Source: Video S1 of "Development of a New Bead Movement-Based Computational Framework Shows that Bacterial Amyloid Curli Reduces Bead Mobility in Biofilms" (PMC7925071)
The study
The authors add 1-µm fluorescent beads to bacterial biofilms, image them in 3D over time by confocal microscopy, and build software to track the beads. They compare Enterococcus faecalis, Escherichia coli, Salmonella Typhimurium and mutants of the latter two lacking the amyloid fibre curli.

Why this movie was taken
It shows the E. faecalis (strain OG1RF) biofilm, a species not known to make curli. It was probably grown 24 h on a glass coverslip, then inverted and sealed on a slide with a shallow well; the file could instead be the companion biofilm in an optical-bottom plate. Green is SYTO 9, which stains bacterial DNA, not whole cells or matrix. Red is negatively charged glyoxylate beads, added for 1 min before washing. There is no flow. Single panel: a tilted 3D rendering in a box with ticked axes. Each frame is a stack of about 36 to 40 slices, 0.5 µm apart, taken one after another over about 50 to 60 s; 20 frames, about 18 to 20 min in total. Pixel size 0.48 µm.

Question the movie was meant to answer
Do the beads and the biofilm change position over time, and if so, how?

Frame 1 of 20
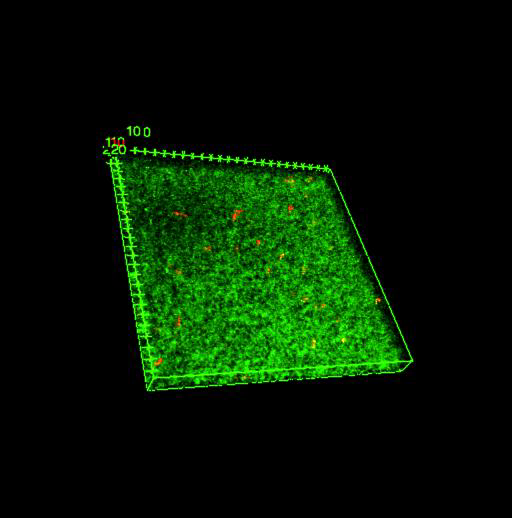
The system is a mature community of *Enterococcus faecalis*, a non-motile, ovoid coccus that grows in pairs and short chains. In other work, its biofilms are held together by pili, polysaccharides and extracellular DNA, some of it released by the autolysin AtlA (PMC10380289). Curli are not known to contribute. The negatively charged beads are about the size of one cell and serve as passive probes. Bacterial surfaces are usually negative too, so beads probably stay by lodging among cells or sticking weakly.

With no flow and no swimming, a bead can move by thermal agitation, by being carried as neighbouring cells and matrix shift, or by settling. A free 1-µm bead would diffuse several micrometres between stacks, whereas a firmly held bead would stay put.

At the start, SYTO 9 shows a nearly confluent, mottled layer of DNA-containing cells, not resolved singly at this sampling. The dark gaps may hold unstained matrix or fluid. The weaker signal toward one far corner could mean sparser cells or poorer staining or light collection. Roughly two dozen beads or small clusters are scattered across the biofilm. Some overlap the SYTO 9 signal, but this does not show that they sit among cells, because the view projects the whole depth and bead light may leak into that channel. Several look elongated, which could mean clumping or movement during the slow stack. One frame cannot show whether anything is mobile.

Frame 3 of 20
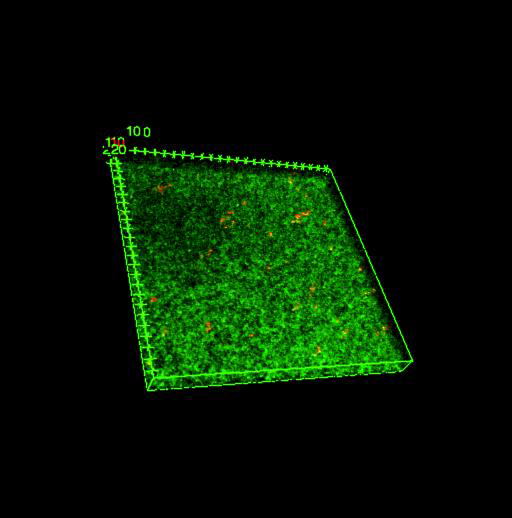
The biofilm holds a few beads in place but leaves most mobile. At least four small, faint beads recur at the same spots in each stack, all in the half of the biofilm away from the dim corner. Most of the brighter beads and groups vanish from their places and others appear elsewhere from one stack to the next. The stationary beads argue against drift of the whole sample.

The mobile beads are probably diffusing thermally through fluid or very loose cell layers, since a free 1-µm bead in water would wander about 10 µm per minute. Several appear as broken streaks or fragment groups, as expected if a bead moves between slices, so exact paths and identities are uncertain. My earlier suggestion that beads stay by lodging probably fits only the held minority.

The cell layer stays confluent, yet its mottling is almost completely replaced from one stack to the next. The changing patches are as broad as the mottling itself, broader than pixel noise, and in companion movies of clumped biofilms from the same study dense cell patches keep their texture over this time. The enterococci, or small groups of them, are therefore probably also being jostled about, so much of this layer seems loosely held.

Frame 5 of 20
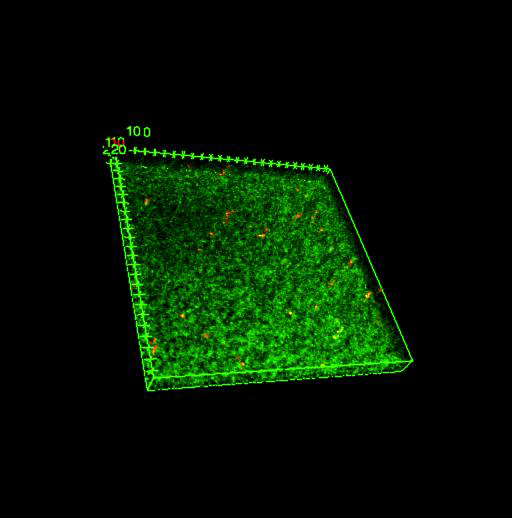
The mobile beads keep wandering around or over the cells without a shared direction, which favours thermal motion over flow or a sliding biofilm. Many bright beads now have a plausible partner several micrometres away in the preceding stack. Three at the near corner shift roughly the same way, but likely partners elsewhere go other ways, so this is probably chance. These links are tentative, and they soften my earlier picture of beads simply vanishing and appearing elsewhere.

At least five faint beads in the half away from the dim corner hold their places. One of these, in the far corner, was absent from its spot in the first two stacks and has stayed there since the third, so the biofilm probably caught it after the washing step. Cell contacts or matrix probably trap these beads, while most meet little resistance. The biofilm therefore seems to offer two environments, but the view does not show clearly whether mobile beads are within the layer or in fluid over it.

The cell layer stays confluent. SYTO 9 has lost roughly a sixth to a fifth of its signal in bright and dim regions alike, which fits bleaching better than local cell loss.

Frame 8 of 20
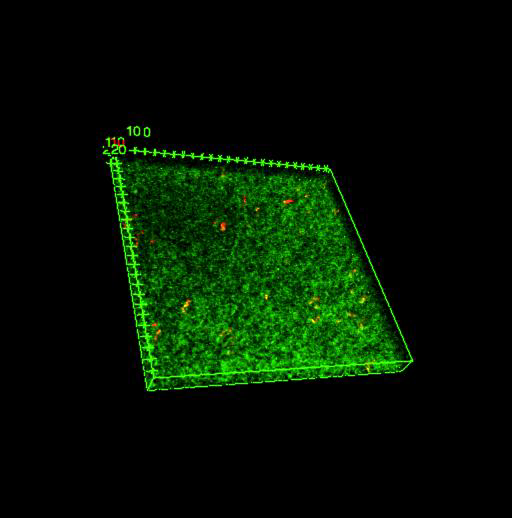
The beads keep wandering over and among the *E. faecalis* cells in irregular steps. Several can be followed tentatively from stack to stack, moving roughly 5 to 15 µm at a time, about what thermal diffusion of a 1-µm sphere in water predicts. One, in the middle of the near half, seems to shift a long way, then barely move. Others go different ways, with no common drift, so neither flow nor a sliding biofilm is needed. Crowding in the near half toward the brighter side, and new beads along the dim-side edge, are probably chance encounters and arrivals from outside the field.

The held population itself turns over. Near the brighter edge, a bead reaches a spot that was empty before and then stays on it for the last two stacks. Farther back along the same side, a bead that had held its place through the first six stacks is gone, either released or lost from view. At least four others stay put, even among mobile beads that come close. Attachment by cells or matrix is therefore local and probably reversible, and whatever moves the other beads does not carry the attached ones along.

The cell layer stays confluent, and SYTO 9 dims a little further across the whole layer; bleaching is likelier than cell loss.

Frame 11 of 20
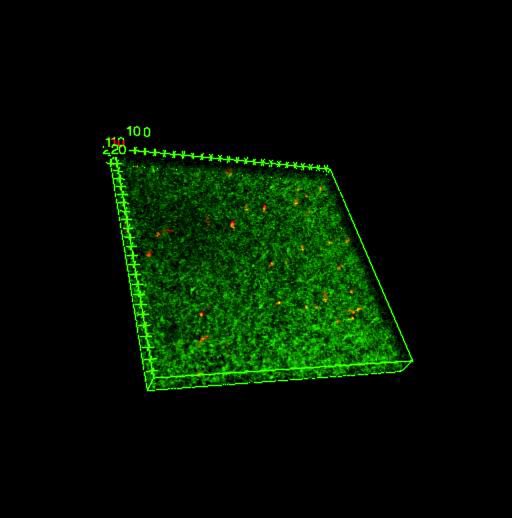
The two environments persist: some beads are held by the *E. faecalis* layer while others move past. Five compact beads in the brighter half keep their places, two in the far corner and three toward the near side, even as mobile beads come near. They include the one that settled near the brighter edge a few stacks ago, so trapping by cells or matrix looks durable once it happens.

The mobile beads take uneven steps. One in the near, dim-side quarter barely moves, jumps about 10 µm, then slows to a few micrometres; another, in the middle of the far half, moves several micrometres and then nearly stops. Such variation fits thermal motion. The shorter steps could also mean brief hindrance by cells or nearby surfaces.

Some beads in the middle and dim half shift toward the brighter side, but the tentatively linked beads as a group do not. Their average leans only about 2 µm per stack toward the far side, small beside single steps of about 8 µm, and the trapped beads do not follow. Chance is likely, though weak local fluid motion remains possible.

The cell layer stays confluent. Its mottling is again almost wholly new in each stack, so loose cells are probably still rearranging.

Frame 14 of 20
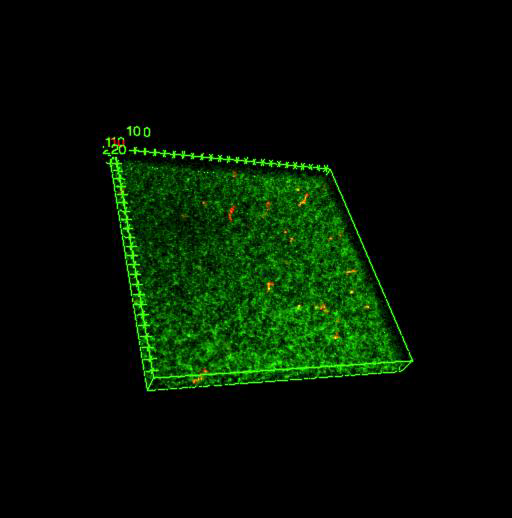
The *E. faecalis* layer keeps its small set of trapped beads while the rest go on diffusing. Five compact beads in the brighter half hold position through every stack. A bright mobile bead appears almost on top of one of them and is tentatively about 15 µm away a stack later, leaving it in place. Between two of the near-side held beads, another bead arrives at frame 13, and one may still be there a stack later, though a brighter neighbour partly hides the spot. Trapping is thus very local, probably set by contacts with nearby cells or matrix.

In the middle of the biofilm, two mobile beads step back toward the dim or far side, and the linked beads together show no net drift. This favours chance over the weak local fluid motion I raised earlier. One bead in the far half creeps a few micrometres per stack, then appears as a curved streak, as expected if it wandered during the slow scan. Two beads vanish from the near, dim-side interior, perhaps by diffusing out of the imaged depth, which would place them in fluid or very loose layers.

The cell layer stays confluent.

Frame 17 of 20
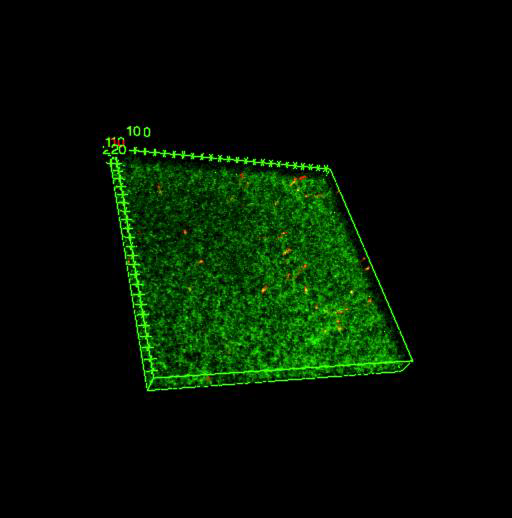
The *E. faecalis* layer continues to trap beads locally while the others diffuse, and the trapped set is growing. Six compact beads in the brighter half hold position, two in the far corner and four toward the near side. The newest, which arrived between two others at frame 13, has now kept its spot for several stacks while mobile beads pass. A further bead has occupied one spot close by in the last two stacks, too briefly to call it held. Beads thus seem able to attach minutes after washing, wherever cells or matrix offer a grip. Another, brighter bead near them shifts only a few micrometres over three stacks, then seems to move farther, perhaps after brief hindrance.

The mobile beads show the reversals expected of thermal motion. One in the dim far half steps away and then comes back, while neighbours in the middle separate in tentative steps of about 5 to 10 µm.

Two beads appear in the dim interior with no close predecessor. Their likeliest source is above or below the imaged depth, which complements the earlier disappearances and suggests vertical exchange through fluid or loosely packed cells.

The cell layer stays confluent. Small dark gaps open and close in its mottling, probably as loose cells rearrange.

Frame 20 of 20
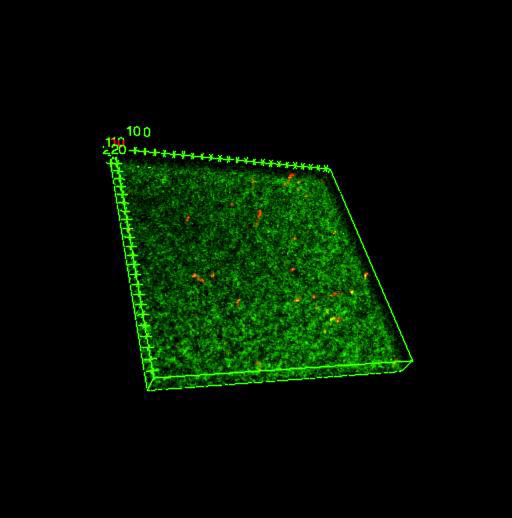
The *E. faecalis* layer ends with more beads held than it began with, while most still diffuse. Seven compact beads keep their places, two in the far corner and five toward the near side of the brighter half. They include the one that took up its spot three or four stacks ago, and a streaked mobile bead now lies beside one of them. This argues against whole-sample drift, although the held beads only report their own surroundings.

The mobile beads move unevenly. A tentatively linked bead in the middle steps about 10 µm at a time toward the brighter side, while its neighbour slows to a few micrometres per stack. Others in the dim half head toward the far side, so there is no strong shared direction; any average shift, about 2 µm per stack, is small beside the single steps. An elongated bead appears in the far half without a nearby predecessor, again consistent with vertical exchange.

Over the movie, the cell layer stays confluent. SYTO 9 stopped falling about halfway through and recovers slightly in the dim corner, which speaks against progressive cell loss. Yet the mottling never settles and most beads are weakly confined, probably by fluid or loosely linked cells that move too. A link to missing curli cannot be drawn from this biofilm alone; it needs the comparison with curli-producing strains and their mutants.

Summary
A 24-h *E. faecalis* biofilm, a confluent layer of non-motile cocci, is probed with cell-sized beads that report how tightly their surroundings confine them. Over about 19 min most beads keep moving, by irregular steps of roughly 4 to 16 µm per stack. Their spread corresponds to a diffusion coefficient of about 0.3 to 0.5 µm²/s, close to the 0.45 expected for a free 1-µm sphere in water. Directions differ and reverse, streaks suggest movement during a scan, and beads appear or vanish inside the field, probably through vertical exchange.

A minority is held, all in the brighter half. Three compact beads stay put from start to end. Others join them at about 2, 6, 12 and 15 min and remain, while one held for the first 5 min or so is lost. Four beads are held at the start and seven at the end.

The SYTO 9 layer stays confluent, but its mottling is almost completely renewed in each stack, so many cells are probably jostling too. SYTO 9 falls by about a quarter in the first 10 min, in bright and dim regions alike, then levels off, probably through bleaching. The likely picture is a fluid-like cell population with a few local sites that grip beads. In *Pseudomonas fluorescens* biofilms, too, the cell-poor voids are much more compliant than the cell clusters (PMC5460257).

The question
Most beads change position by undirected, water-like thermal wandering, while a few stay put. The movie answers this clearly for the beads. It answers less well how single beads move, because a stack takes about a minute, identities are tentative, and depth is hard to read. Average drift is at most about 2 µm per stack at any stage, and the steps are spread as free diffusion predicts, so uneven steps alone do not show hindrance.

For the biofilm, the fixed beads argue against drift of the whole layer, and the renewed mottling suggests local rearrangement without resolving single cells. The movie cannot show whether mobile beads lie within the layer or above it, or whether lacking curli matters.

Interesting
1. *Late capture and release.* Beads settle on previously empty spots by frames 3, 7, 13 and 16 and then stay to the end, while one spot held through frame 6 is empty afterwards. Attachment may be slow and reversible, with capture outpacing release. Fairly sure the spots become occupied; less sure each is one bead throughout, or that the lost bead was released. Test with faster imaging, and compare pilus mutants or DNase treatment.

2. *Uneven holding.* Every held bead lies in the brighter half, although only about half of the mobile beads do. Cells may be denser or more cohesive there, or beads there may lie nearer a surface that grips them. Moderate confidence in the pattern, low in the cause: held beads are few, and the dim region may reflect staining or light collection. Test with depth-resolved maps of cell density, matrix and bead mobility over several fields.

3. *A fluid cell layer.* The mottling keeps almost no memory from one stack to the next, whereas dense cell patches in two companion movies of clumped biofilms keep theirs. The changing patches are broader than noise, so loose cells probably move as freely as the beads. In other conditions, 24-h OG1RF biofilms are smooth layers of single cells (PMC8262879), so much of the signal here could come from cells loosely piled or suspended over an attached base. Moderate confidence, since imaging settings may differ. Test by tracking sparsely labelled cells beside beads, and by washing harder.

